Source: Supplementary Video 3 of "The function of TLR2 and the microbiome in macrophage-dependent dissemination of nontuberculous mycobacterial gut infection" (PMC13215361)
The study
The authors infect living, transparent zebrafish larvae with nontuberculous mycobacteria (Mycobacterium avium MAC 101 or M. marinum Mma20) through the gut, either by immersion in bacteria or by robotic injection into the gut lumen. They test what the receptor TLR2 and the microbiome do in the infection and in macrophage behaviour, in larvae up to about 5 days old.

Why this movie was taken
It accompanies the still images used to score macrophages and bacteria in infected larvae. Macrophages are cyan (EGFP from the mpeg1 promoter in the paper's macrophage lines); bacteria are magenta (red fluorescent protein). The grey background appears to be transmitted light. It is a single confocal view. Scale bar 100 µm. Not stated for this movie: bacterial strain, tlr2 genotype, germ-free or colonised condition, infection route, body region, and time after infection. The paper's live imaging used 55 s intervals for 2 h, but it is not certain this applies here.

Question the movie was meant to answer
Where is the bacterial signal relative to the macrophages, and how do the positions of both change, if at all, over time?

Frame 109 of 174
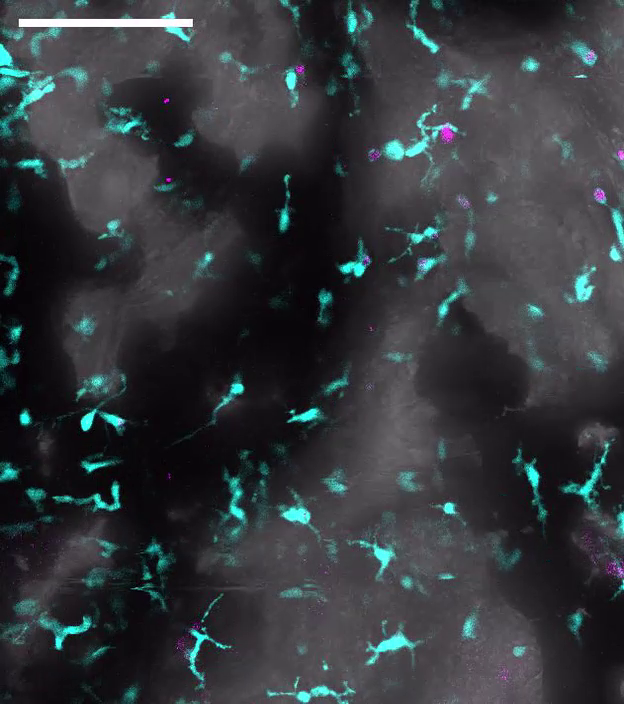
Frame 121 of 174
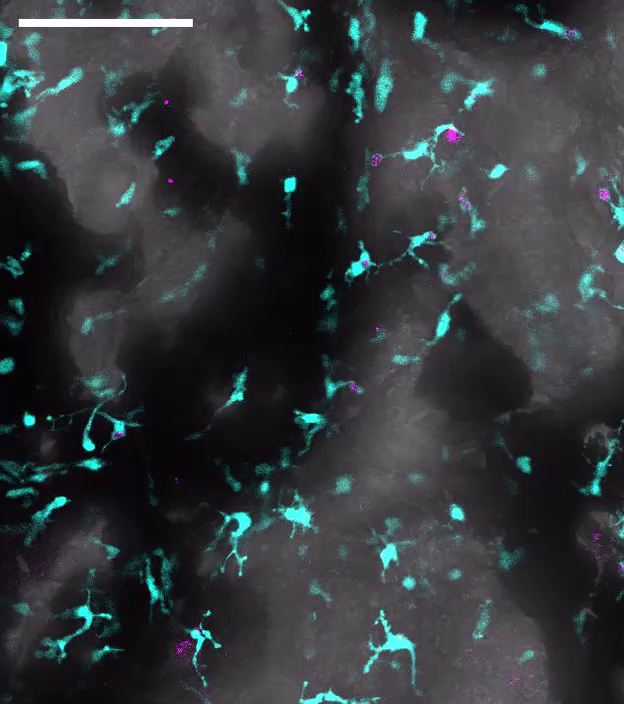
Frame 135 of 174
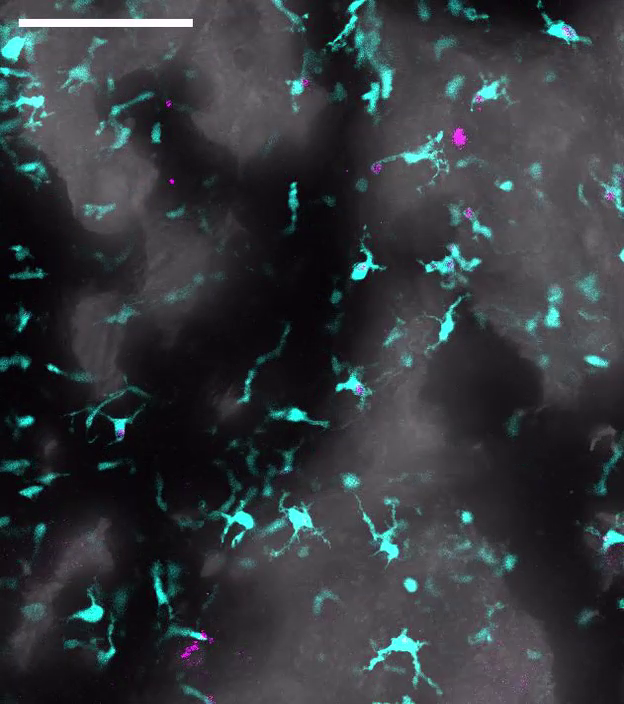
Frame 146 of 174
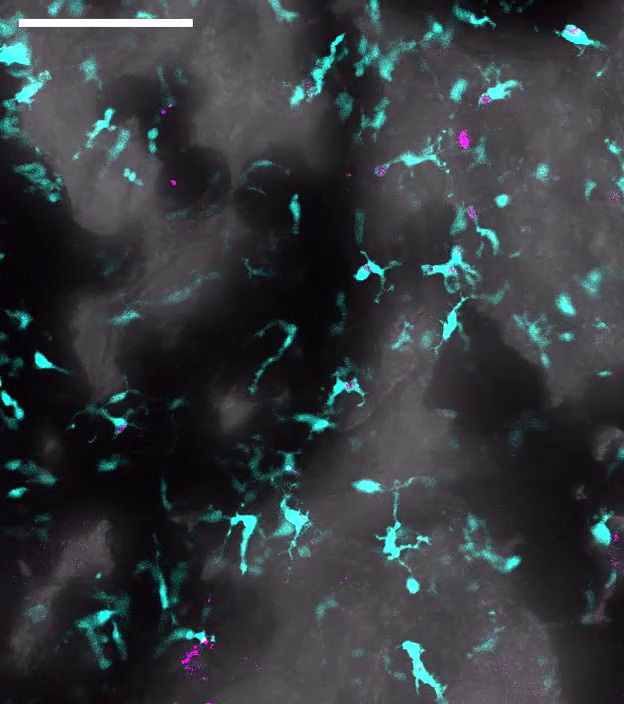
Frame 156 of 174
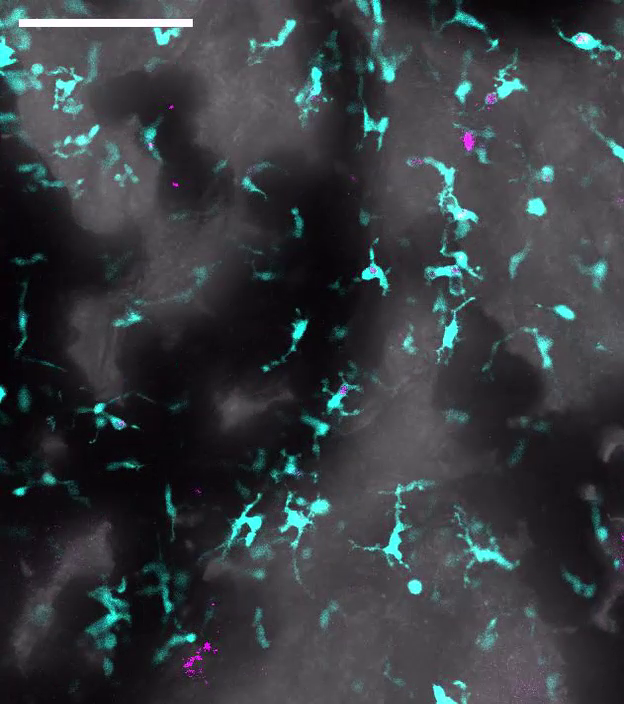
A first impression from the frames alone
Candidate capture sequence: a faint spot at an arm tip becomes cargo carried in the cell body. Seen: at frames 104-109 a faint bacterial spot lies at or just beyond a macrophage arm. At 114-124 the arm overlaps it, and by 129-139 it lies within the cell outline. What appears to be the same cell then becomes an arch, a rod and a downward-shifted cell (144-174) with the spot following. Inference: this is the most continuous uptake-and-retention candidate in the movie, linking events the notes treated separately. Early brightening may partly reflect focus.

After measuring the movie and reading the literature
Bacteria probably already inside the macrophage's arm
In one living fish larva, a bacterial spot that seems to be grabbed at a macrophage's arm tip and drawn into the cell was probably already inside the arm, and in a neighbouring cell a similar spot plainly moves from body to arm and back.

A macrophage that catches a bacterium with an outstretched arm and reels it in would be attractive to see in a living larva. The pixels show a spot passing from arm to body. They do not show a catch, and the movie has no depth or membrane marker that could prove one.

Two neighbouring macrophages on the dark/pale border fit the description. In cell B, the better match, a faint spot appears at an arm end at frame 99, hardly moves until about 118, then shifts about 6.5 µm inward by 124. Its distance from the cell centroid falls from 14.9 to 4.3 µm, and spot and cell then travel together (r = 0.92 in y, 0.80 in x) as the cell becomes an arch, a rod and moves down. The sequence and the retention are real.

Was the spot outside first? In 2 of 2 frames at 99-100 it shows no macrophage colour, which counts against my reading, though it is very dim. In 8 of 8 frames at 103-110 it does. Most of those frames are weak evidence because the arm lies beside the spot: 31% of similar specks 1-8 px from a cell look the same. The useful frames are 109-110, when the arm is out of view at two of three thresholds and the spot still carries cyan of about 8. Only 7 of 2,164 cell-free sites at that distance and 4 of 145 matched remote specks do so. By 115-123 cyan lies on the far side of the spot. So B's cargo was probably in a cell-derived bulb before the claimed capture. Uptake just before 103, or a separate GFP-positive fragment, remains possible.

Cell A makes the trap plain. Its spot is inside the body at 83-95, slides into an arm bulb at 96-108 and returns by 119-135. Viewed from 104, it would pass for a capture. Pre-existing cargo is thus seen in 1 of 2 candidates and inferred in the other. A third cell keeps magenta at an arm end, but its cyan is patchy.

The paper uses this movie only to confirm co-localization. Its live-imaging figures plot macrophage tracks and speed, its stills count infected cells, and its other two movies cannot test the event. Phagosomes at branch tips carried to the body are described in zebrafish microglia (PMC9674339).

Conclusion: movement confirmed, capture not supported. Why cargo moves between arm and body is untested.

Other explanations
1. Fresh capture at the arm tip during 104-124 (the reader's reading): about 8% for B; contradicted for A. For: spot at a tip, then 6.5 µm inward. Against: cyan already at the spot at 103-110.
2. Capture just before, at about 99-103: about 12% for B. For: no cyan at 99-100, rising at 101-105. Against: the spot is very dim there, and earlier history is out of view.
3. A separate small GFP-positive body (fragment or infected cell) that B then takes up: about 13%. For: at 109-110 the spot has its own cyan with a gap to the cell. Against: the arm meets the spot at 99-108 and again from 111.
4. Overlap in projection only: about 2%. Against: spot follows the cell through shape change and a 16 µm shift.
5. Different cells at 104 and 144: rejected by frame-by-frame montages.

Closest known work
Nearest: PMC9674339 (passages opened): zebrafish microglia form phagosomes at tips of branches averaging 20 µm, then carry them to the cell body. Same: macrophage-family cell in a living zebrafish, cargo at an arm tip then in the body. Differs: dead neurons, brain, membrane label, engulfment itself seen. Left as new here: only mycobacterial cargo in a non-microglial setting (region not stated), and body-to-arm movement in one cell.
PMC12402336 (opened): dendrite-like pseudopods with enlarged tips increase bacterial uptake; Salmonella, mouse and cultured cells.
PMC3791455 (opened): filopodia hold surface-bound E. coli, a lamellipodium lifts them; culture.
PMC9890051 (opened): MAC 101 nearly always inside zebrafish macrophages; no arm-tip cargo in passages read.
PMC13275888 (opened): macrophages engulf M. avium-infected neutrophils; bears on rival 3.
PMC5717010 (opened): review of zebrafish macrophage-microbe imaging.

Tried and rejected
Brightening as evidence of arrival: rejected, both colours rise together; but their frame-to-frame changes do not correlate, so focus is not proved either. Cyan next to an arm as evidence of containment: weakened, since 31% of matched specks 1-8 px from a cell show as much. RGB unmixing alone: grey texture can mimic the dyes, replaced by colour differences. First magenta calibration found no pixels, redone. Two dark-area specks too dim as controls. No trace of spot B before 99. Frame interval is uncertain (174 frames at 55 s would be about 160 min, not 2 h), so I give frames.

